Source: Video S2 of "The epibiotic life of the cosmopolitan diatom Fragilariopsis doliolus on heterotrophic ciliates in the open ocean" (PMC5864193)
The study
The authors examine an association between the chain-forming pennate diatom Fragilariopsis doliolus, whose chains can be barrel-shaped, and tintinnids, heterotrophic ciliates that live in a shell (lorica) and bear membranelles. They use microscopy of fixed ocean samples, DNA sequencing and, for this movie, live recording.

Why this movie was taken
It is one of four recordings of living consortia. Plankton was collected with a 20 µm mesh net off Ubatuba, Brazil, in June–July 2017, diluted in surface seawater, kept at 21–23 °C and viewed in a dish soon after sampling. It is a single transmitted-light view (inverted microscope, 40X objective, high-speed camera), with no stain or fluorescent marker described. Other plankton from the sample are also in the field; the paper does not name them for this movie. The tintinnid genus is not given. Recordings were taken at 500 or 1000 frames per second and stored at 30; which rate applies here is not stated, and no clock is printed. Scale bar 50 µm.

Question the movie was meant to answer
Does the living consortium move, and if so, how and in which direction relative to the tintinnid's membranelles?

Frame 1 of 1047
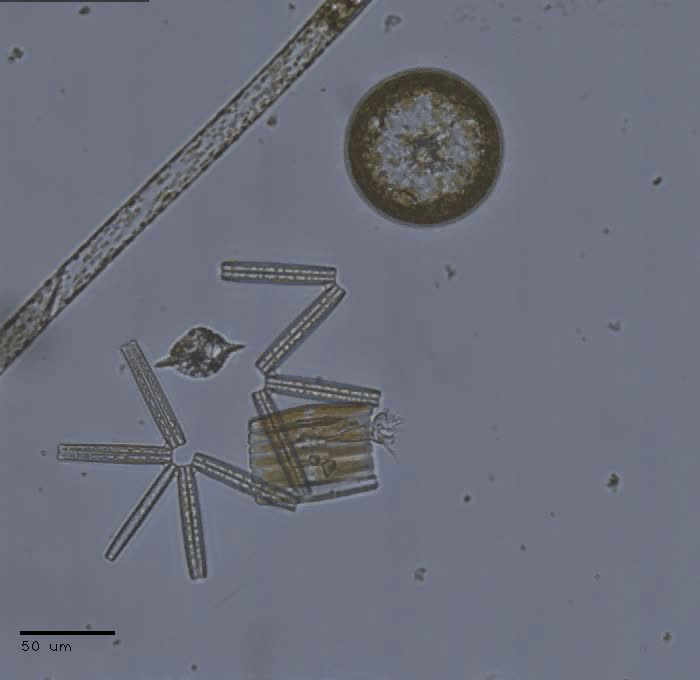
The consortium is a diatom barrel with a ciliate inside: *Fragilariopsis doliolus* cells lie side by side in a chain curved around the tintinnid, whose membranelles emerge as a tuft from one open end. The barrel is about 65–70 µm long, and its pigmented bands are the diatoms' plastids, so these cells look intact. Behind the tuft, a faint outline tapers some 25 µm into the barrel, probably the ciliate's body or lorica; the two can't be told apart.

The diatom chain has no flagella or cilia to swim with, so the tintinnid is the likely motor. In tintinnids and their relatives, the ring of membranelles serves both feeding and locomotion, and can drive the cell forward or backward (PMC7384128). The movie tests whether this motor can carry the diatom load, and whether the membranelles lead or trail.

Now the membranelles are extended and splayed rather than withdrawn, so the ciliate is probably active, but one frame can't show beating or travel. A zigzag-to-stellate chain, probably *Thalassionema*, overlaps the barrel; whether it touches or could hinder it is unclear. The large disc and long tube are probably a *Coscinodiscus*-like and a rhizosolenid diatom, and the two-horned cell perhaps a dinoflagellate. Non-swimming neighbours can help separate propulsion from water drift.

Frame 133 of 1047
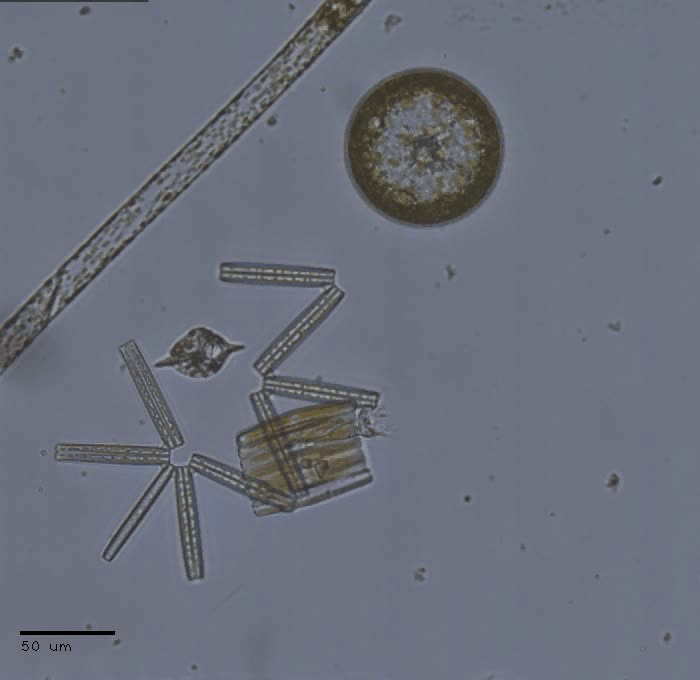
The tintinnid is backing its diatom load away from its membranelles with a reversed beat. On the side of the tuft nearer the barrel's midline, each membranelle sweeps straight and extended from the side toward the oral end, then returns curled. A straight blade grips more water than a curled one, so each cycle should push water off the oral end and the barrel the other way. The stroke repeats about every 30 frames, or 17–33 times per second at 500 or 1000 frames per second. In *Paramecium*, calcium entering the cilia reverses the power stroke (PMC8964087); nothing here reports calcium.

The barrel's middle travels about 5 µm and tilts by about 9°, over 0.13–0.26 s, so roughly 20–40 µm per second. The membranelles emerge near one side of the barrel, so off-axis thrust would also turn it in the direction seen.

The large disc-shaped diatom and the tube stay put. The zigzag-to-stellate chain and the horned cell shift about 1 µm the barrel's way, and the barrel slides past the chain, so they aren't rigidly joined. The horned cell lies clear of the barrel, so dragged water is more likely than contact.

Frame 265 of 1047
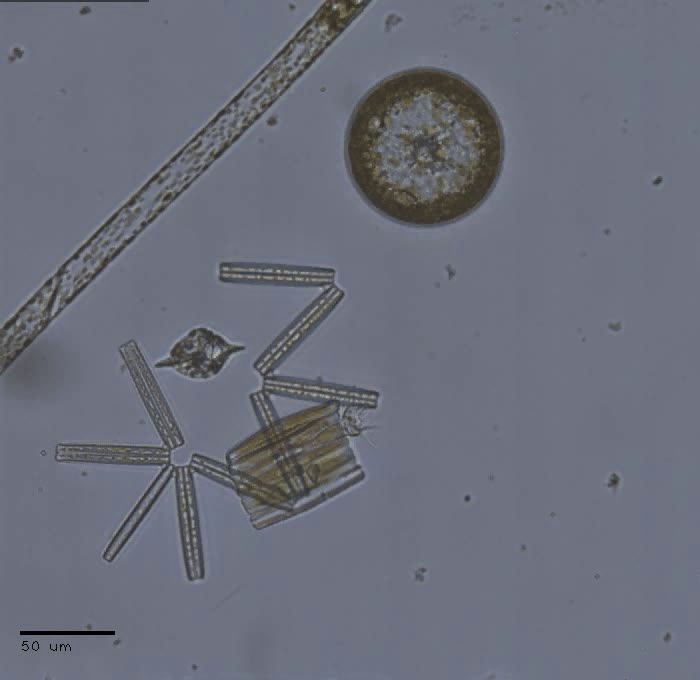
The tintinnid keeps driving the barrel backward, membranelles trailing, and the path is now clearly a curve. The diatom chain travels about another 6 µm, slightly faster than before, and swings roughly 9° more in the same direction. Together these give a turning radius of only a few tens of µm, less than the barrel's own length. That fits a steady push applied off the barrel's midline, since the membranelles still emerge beside one wall, although a one-sided beat could do the same.

The reversed stroke continues and has quickened: the extended membranelles sweep from the side toward the oral end about every 26 frames, instead of 30. Faster travel with faster strokes is what a membranelle-driven load should do.

The diatoms hold their side-by-side arrangement, so the barrel moves as one stiff load. A ring-like and a wedge-shaped body keep their places within it, the ring being hidden only where an arm of the zigzag chain passes across, so there is no sign of roll about the long axis.

The zigzag chain now barely moves while the barrel slides past it. This weakens the idea of contact; the two probably lie at different depths.

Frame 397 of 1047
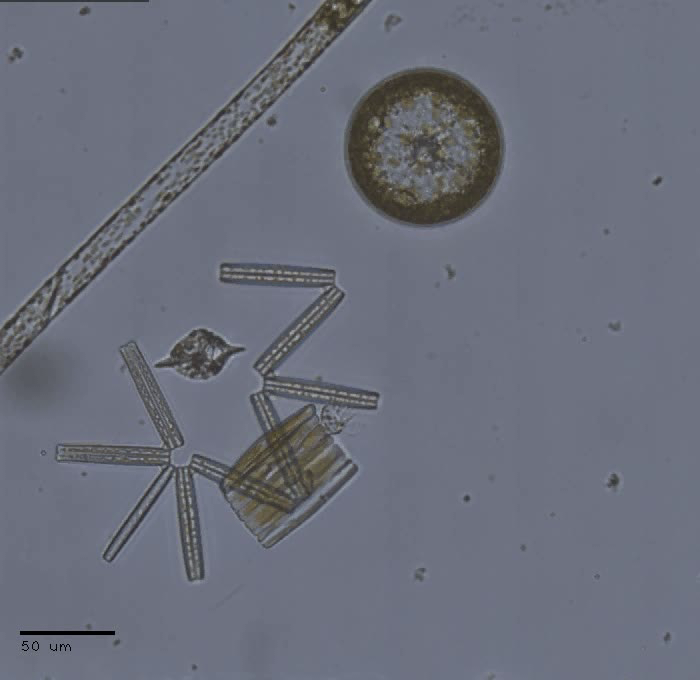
The tintinnid is now turning its diatom load more sharply while still backing it away from the membranelles. The barrel travels about 7 µm, its longest step so far, but swings roughly 15°, more than in either previous interval. At this size and speed viscosity dominates, and a barrel would coast for only milliseconds after the push stopped, so the ciliate must be supplying force throughout. The strokes show this directly: extended membranelles keep sweeping toward the oral end, at much the same rate, about every 26 frames.

The tuft still emerges beside one wall, and a rearward push there would turn the barrel the way it goes. Because turning grows much more than travel while the rate of beating holds, the ciliate has perhaps made its beat more lopsided; drag from the dish floor is another possibility. A shift of the ciliate in its lorica is unlikely to be the cause, since the tuft's base moves only about 1 µm, and toward the midline.

The barrel keeps its outline and apparent length, so it turns mainly in the plane of view, with little tilt. The zigzag chain stays nearly still as the barrel pivots across it, further evidence that they aren't joined.

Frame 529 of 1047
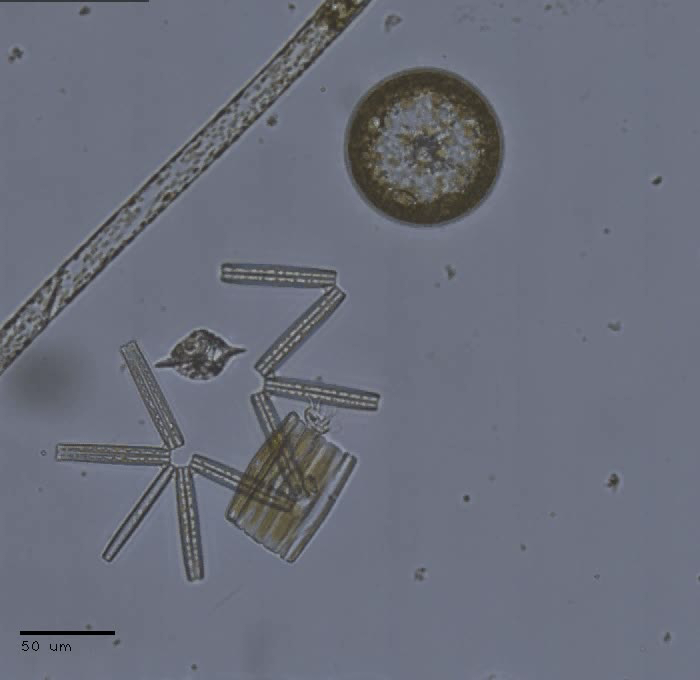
The tintinnid is now turning its diatom load more than it is carrying it away. The barrel's middle travels only about 6 µm while it swings roughly 17°, so the turning radius has shrunk to about 20 µm. It is almost pivoting about the wall opposite the membranelles. The end without membranelles sweeps some 14 µm, while the membranelle end moves much less, mainly sideways.

Steady backing with a push beside one wall still fits the turn's direction. Because the barrel also slips sideways, that push alone may not be enough; uneven drag, perhaps from the tuft or dish floor, is a possible addition. The ciliate has not changed its stroke rate, still about one every 26 frames, nor the stroke's direction on the midline side, toward the oral end. A more lopsided beat would explain the tightening, but the membranelles on the other side of the tuft can't be followed well enough to compare the two.

Some membranelles now overlap a cell of the zigzag chain, whose cells shift by less than a micrometre, which again suggests different depths. The *Fragilariopsis* cells stay aligned, so the chain withstands the turning force.

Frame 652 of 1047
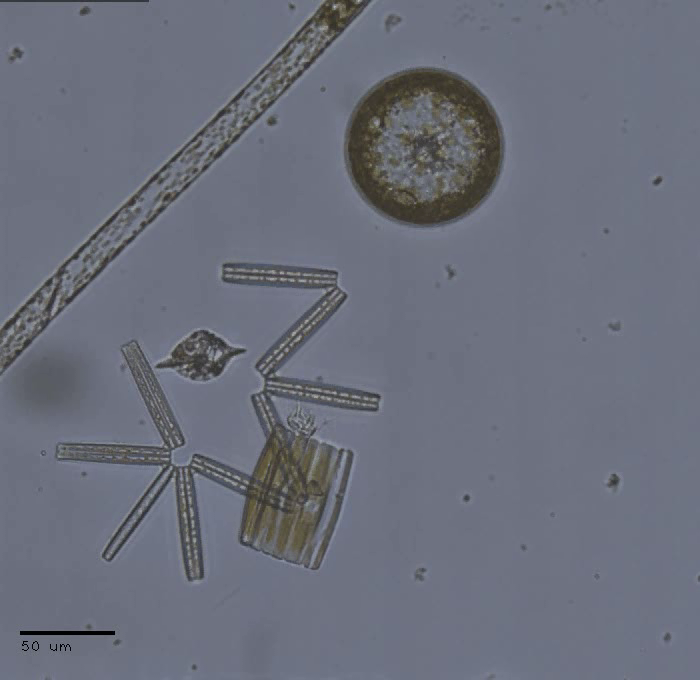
The tintinnid is holding its diatom load in the same tight backward turn, and the turn has stopped tightening. The barrel's middle travels about 6 µm while it swings roughly 15°, so the radius stays near 20 µm. That counts against a continuing drift toward more lopsided beating; a persisting imbalance of thrust and drag is simpler.

Late in the interval the motor slows. The strokes, which had come every 26 frames, come 32–40 frames apart after about frame 590, and both travel and turning ease with them. Thrust, drag and turning should fall together like this when an unchanged stroke is simply repeated less often.

The wall nearest the membranelles slides backward by about 9 µm, while the opposite wall mostly swings about a point near its oral end. This is what a rearward push beside one wall should do, and the tuft still sits roughly 8 µm off the barrel's midline. It spreads and gathers as its membranelles sweep out and back, so these shape changes are beating rather than withdrawal.

The diatom chain keeps its width and alignment through about 65° of total turning, so the ciliate steers it as one body.

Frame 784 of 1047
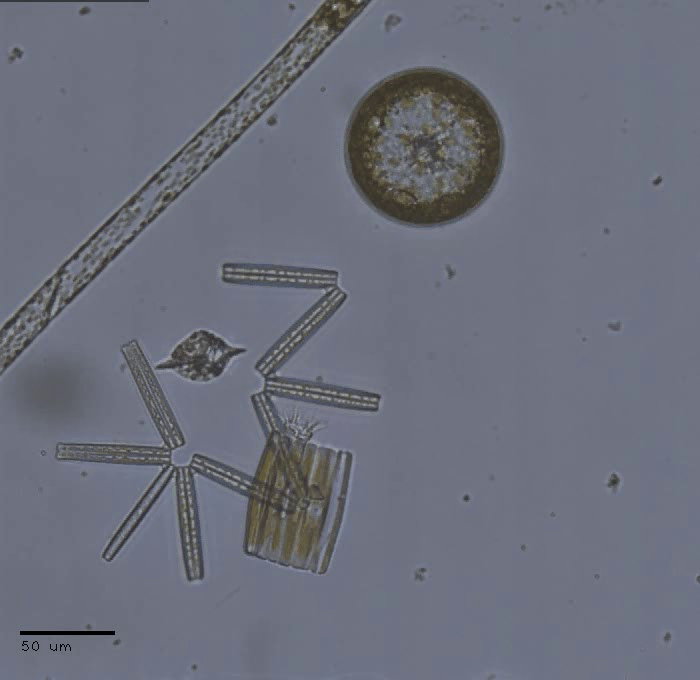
The tintinnid has slowed its beat and, by the end of the interval, has almost stopped turning its diatom load, though it still eases it backward, membranelles trailing. Strokes now come about every 38 frames instead of 26. The barrel's middle travels only 3–4 µm and it swings about 4°, against 6 µm and 15° over a slightly shorter interval before. The turn carries on at first and fades after about frame 700, so the path then straightens.

Slower beating alone doesn't explain this: where viscosity dominates, repeating the same stroke less often should slow travel and turning together, yet turning falls by about three-quarters and travel by about half. The tuft still sits 8–9 µm off the midline, so its position can't by itself set the turn. Probably the ciliate has also redirected or evened its beat; changed drag near the dish floor or the zigzag chain is an alternative, although that chain stays still.

The membranelles go from a gathered tuft to a splayed fan as they beat, and the extended sweep on the midline side still runs toward the oral end. The ciliate therefore remains in reverse, extended and active rather than withdrawing.

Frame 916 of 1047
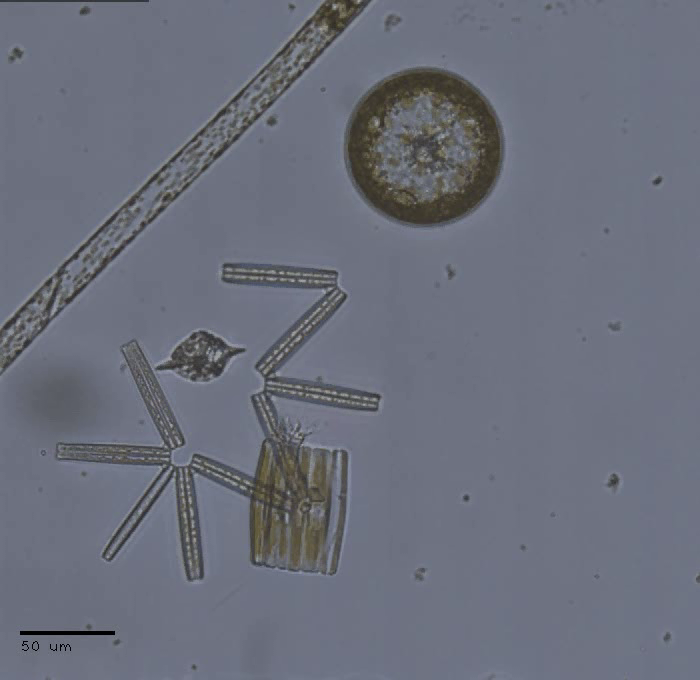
The tintinnid now gets its weakest push from its membranelles, and it inches its diatom load backward while turning it again. The barrel's middle travels only 2–3 µm, the least of any interval so far, and swings roughly 7°, more than before and in the same direction. The wall nearest the membranelles slides back about 5 µm while the opposite wall mostly pivots, restoring the earlier radius of about 20 µm. The straightening was therefore brief.

The stroke rate barely changes, at about one every 36 frames, but the stroke's form does. On the midline side the membranelles look nearly as straight on the way out as on the way back, and they swing less far to the side. Where viscosity dominates, a stroke that retraces its own path gives almost no net thrust, so this more symmetric beat probably explains why each stroke now carries the barrel only about 0.7 µm, half its best. Uneven drag could add to the loss. The membranelles stay extended, with no withdrawal to explain the slowing.

The ring-like body seen through the barrel keeps its place beside the wedge-shaped one and moves with the diatoms, so it lies in or on the consortium and isn't part of the stationary zigzag chain.

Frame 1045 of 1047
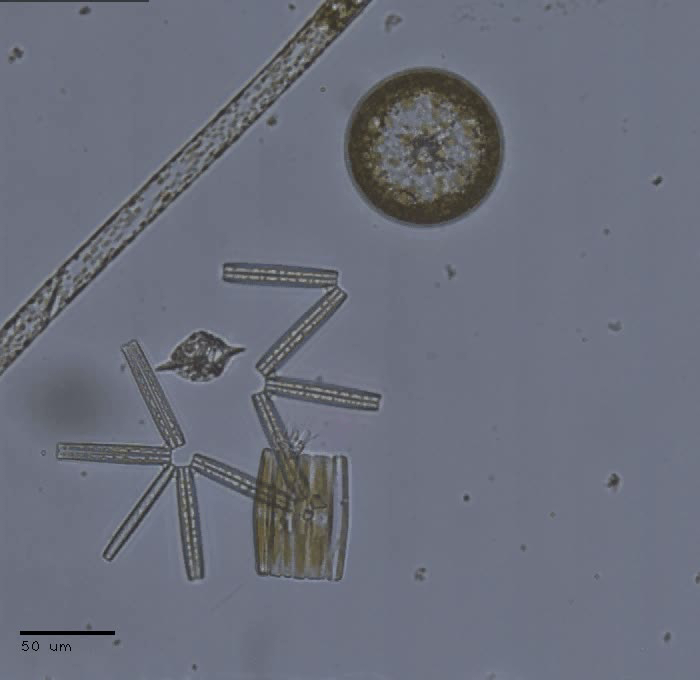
The tintinnid is again pushing its diatom load back along a nearly straight path, membranelles trailing, and its thrust has partly recovered. The barrel's middle travels about 4 µm, clearly more than last time, but it swings only about 3°, against 7° before. Both walls now slide backward instead of one pivoting.

The membranelles beat a little faster, about every 32 frames, and the extended sweep on the midline side again runs mainly toward the oral end. Each stroke now carries the barrel about 1.1 µm instead of 0.7, so the stroke itself, not only its rate, has changed. Turning varies independently of travel, so the ciliate is probably adjusting its stroke pattern, unless drag near the dish floor changes. The tuft's base stays off the midline, so a shift in its position doesn't explain the straighter path.

The ring-like body travels with the barrel while the zigzag chain stays put.

Across the movie, the consortium moves roughly 40 µm and turns about 80° in one direction as a stiff unit, always backing away from its membranelles. The reversed sweep can be followed for most of that time on one side of the tuft; the water flow it should drive isn't visible.

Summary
The tintinnid acts as the motor for a stiff load of *Fragilariopsis* cells. Its membranelles protrude from one end of the diatom barrel and beat regularly, sweeping extended from the side toward the oral end, and the barrel backs away from them. If every recorded frame was kept, the movie lasts about 1.0 s at 1000 frames per second or 2.1 s at 500.

Up to frame 265 (0.26–0.53 s) the barrel backs along a curve. By frame 529 (0.53–1.06 s) the turn has tightened to a radius of about 20 µm, which holds to about frame 652. It nearly straightens by frame 784 (0.78–1.57 s), turns again by 916 and straightens by 1045. The beat quickens from one stroke per 30 frames to one per 26, slows to one per 36–38 after about frame 590, and ends near 32; travel rises and falls with it. In all, the barrel covers about 40 µm, or 20–40 µm/s, and turns about 80° one way. Its cells stay aligned, and the membranelles show no withdrawal.

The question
The consortium clearly moves, with the membranelles trailing: frames 1, 265, 529, 784 and 1045 show it backing along an arc. The driver is probably a reversed beat. In companion Video S1, where the consortium advances about 45 µm with membranelles leading, the extended sweep runs the opposite way, from the oral end outward. Only one side of the tuft could be followed well here, and water flow isn't visible.

Water drift can't be fully excluded, because the still neighbours may rest on the dish floor. An out-of-focus body does drift, but opposite to the barrel's early travel, and the barrel's path turns with its own axis, which favours self-propulsion. Backing isn't the rule: membranelles also lead late in Videos S3 and S4.

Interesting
1. Turning varies separately from travel (frames 652–1045), and travel per stroke falls from about 1.4 to 0.7 µm by frames 784–916, when the sweep looks nearly symmetric. The ciliate may steer and throttle by altering its stroke, since the tuft's base stays 7–9 µm off the midline. Moderately sure of the change in stroke, unsure that it causes the steering. Test: track both sides of the tuft in three dimensions, with flow-tracing beads and the barrel away from the floor.

2. The wall opposite the membranelles is paler, with a clear strip beside its outermost cell (frames 529, 784, 1045). The barrel may be incompletely closed there, or those cells may have little plastid; an edge-on view is also possible. Low confidence. Test: chlorophyll autofluorescence and confocal sections.

3. The zigzag-to-stellate chain and the horned cell shift about 1 µm with the barrel by frame 133. The chain's zigzag end and the horned cell then swing back as the barrel's path turns, while the star-shaped end stays displaced. Distant objects barely move. The passing consortium probably drags nearby water, though brief touch is possible for the chain. Moderately sure of the shifts, less of the cause. Test: focal stacks, and bead-tracked flow around consortia with and without neighbours.

